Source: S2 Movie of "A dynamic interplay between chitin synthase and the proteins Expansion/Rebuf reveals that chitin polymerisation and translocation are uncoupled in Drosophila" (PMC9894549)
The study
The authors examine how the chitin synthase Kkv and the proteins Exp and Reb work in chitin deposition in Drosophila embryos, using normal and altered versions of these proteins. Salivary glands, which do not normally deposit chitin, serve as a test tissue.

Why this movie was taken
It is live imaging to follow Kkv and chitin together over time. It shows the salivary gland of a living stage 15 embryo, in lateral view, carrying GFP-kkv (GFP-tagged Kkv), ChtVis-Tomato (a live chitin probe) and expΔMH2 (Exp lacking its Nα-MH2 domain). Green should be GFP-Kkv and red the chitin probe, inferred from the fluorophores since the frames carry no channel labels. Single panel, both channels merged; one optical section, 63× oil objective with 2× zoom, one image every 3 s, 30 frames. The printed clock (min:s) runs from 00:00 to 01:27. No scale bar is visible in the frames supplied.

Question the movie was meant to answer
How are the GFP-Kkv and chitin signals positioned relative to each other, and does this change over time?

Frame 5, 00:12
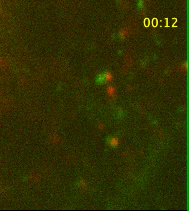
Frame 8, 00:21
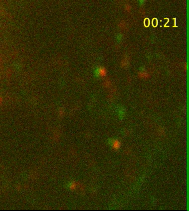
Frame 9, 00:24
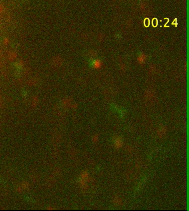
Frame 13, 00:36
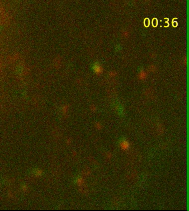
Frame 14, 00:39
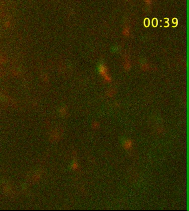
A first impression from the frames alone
The probe focus shed by the Kkv compartment may stay close by and be recaptured about half a minute later. Seen: a probe-rich focus separates at 00:09-00:12, nearly touches the Kkv body again at 00:15, and spreads into a streak on the same side by 00:21. From 00:27 to 00:36 a dim probe spot recurs intermittently on that side. At 00:39 a probe lobe is attached there; it partly detaches at 00:42 and is pressed on again at 00:45. The notes treat the early loss and the later docking as unrelated. Inference: one probe body may stay near the Kkv body on a short tether or in a small confined space, cycling between contact and separation. This would suit polymer still linked to its synthase compartment, or kiss-and-run contact between two organelles. Identity is uncertain because the spot is dim or missing in some frames and the section probably shifted at 00:24 and 00:39.

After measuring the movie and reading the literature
Chitin particle leaves a synthase vesicle, then returns
In one of two movies of fly salivary gland cells, a chitin-probe particle that visibly leaves a chitin-synthase vesicle is beside it again 3 seconds later, whereas in the other movie it cannot be shown that the particle docking half a minute later is the one that left; chance motion could explain either return.

When Exp lacks its Nα-MH2 domain, Kkv makes chitin that is not exported, and probe-positive particles appear in the cytoplasm. The authors filmed two examples of a particle leaving a Kkv vesicle and read this as release of chitin fibres. The question is whether the leaving is final.

The main limits come first. The S2 particle cannot be followed through the gap, and a tether was not demonstrated. In a simple random walk using S1's own step sizes, a separated pair comes back within 10 px in 36% of runs, so a return by itself does not show attraction.

In S2 the early separation is real. A probe focus at the end of the Kkv rod loses almost all underlying GFP by 00:09 and stays 14-17 px from the body until 00:18. It weakens and splits at 00:21 and vanishes at 00:24; a dim spot recurs at 00:27-00:36 and a bright one docks at 00:39-00:45. So the first reader's sequence is in the pixels, with much of the distance change caused by the Kkv body moving away and back. One identity is not established: the link needs a gate at which 42% of random starts also survive, and 2 of 7 other foci reach the same docked particle. A faint focus also sits at the shed position from 00:39 to 01:12, together with the docked one.

S1, which the first reader did not use, has the clearer event. The particle is bright from 00:18 to 00:30, separates to 16.6 px at 00:21, is back at 7.2 px one frame later and stays at 7-8 px for three frames. Tissue hardly moves, and the gap lies within the red channel. Fig 4O'' prints the 00:21 frame and stops there. After that the Kkv body must jump 23 px, so 00:33 is uncertain, and later red is not separable from the level on other GFP vesicles.

Thus 1 of 2 published separations is followed by a traceable return. Other pairs part without returning, and the counts depend on the tracking gate. What is seen is parting and return between a mobile Kkv compartment and a slower particle. Untested are polymer linkage, adhesion, confinement, or lobes of one object turning through a single section. Excess probe between the foci appears in some frames and not others.

I found no report of re-contact in the source passages, the two relevant figures, the rebuttals or the searches. Reversible docking of membrane-less bodies on organelles is known for RNA granules and lysosomes. The modest new point is that, in S1, the printed separation was not final over the next 9 s. Volumetric tracking of many pairs is needed.

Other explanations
1. S2 identity swap: shed focus stays near (93,110) and dims; another docks. About 0.45. For: faint focus 3-4 px from the f7 position versus about 13 px for the docked one. Against: it is much dimmer than at f4-f7 and not detected in several frames of f9-f13, so it may be unrelated.
2. Unlinked motion. S1: about 0.5; for, the 36% random-walk return, and other pairs part without returning; against, the run of 7-8 px distances. S2 docking by an unrelated bright focus: phantom rate 3.6%.
3. Geometry: a multi-lobed compartment turning in and out of one section. About 0.25, not excluded. For: S2 rod shortens at f3-f5 with GFP loss; the lobe changes side at f16-f20. Against: the free focus has almost no GFP.
4. Channel lag or misregistration: a fixed offset of about (-1,-2) px exists and explains colour fringes, not red-red gaps of 9-24 px. Rejected for the main effect.
5. Polymer tether: about 0.15. Red between foci exceeds summed tails at S1 f8 (21.8 vs 11.7), S2 f4 (8.8 vs 1.4, intermediate focus present), f8 (37 vs 26) and f13 (15.0 vs 9.8), but not at S2 f5-f7, f10-f12 or f15.
6. Kiss-and-run of two organelles: about 0.1; disfavoured because single chitin punctae lack CD4-mIFP in fixed glands.

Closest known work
Nearest: PMC9894549 (opened, passages and figures): same movies and separation; what is left as new is the return in S1 one frame after the last printed panel, and the untraceable later docking in S2. PMC4305360 (opened, passages): intracellular chitin particles and separate Kkv vesicles in salivary gland, colocalisation in S2 cells; no dynamics found there. PMC12431666 (opened, passages): reaffirms membrane-less chitin punctae; no re-contact in passages. PMC6890474 (opened, passages): membrane-less RNA granules dynamically coupled to lysosomes by ANXA11; same broad kind, different cargo, identified tether. PMC9882315 and PMC7967022 (not opened, abstract openings only): Woronin bodies hitchhiking on endosomes; fungal chitin synthase vesicles imaged live.

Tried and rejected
Channel misregistration (small fixed offset). Whole-field drift (S2 mostly 0-2 px per step, 3-4 px at f4-f5; S1 1-2 px). Clean out-and-back focus shift. Continuous single-particle track in S2. Steady tether bridge. Return as proof of attraction (36% by random walk). Return as a general rule (automatic pair screen; the counts change with gate: S1 0 of 0, 2 of 5, 3 of 15 and S2 1 of 2, 2 of 3, 0 of 2 at 8, 10, 15 px). Co-transport in S1 after f12: red on the body (amplitude 25-32) overlaps that on other GFP vesicles and total red is fading. Distances are kept in pixels because the scale bars of S4G and Fig 4O imply different pixel sizes.

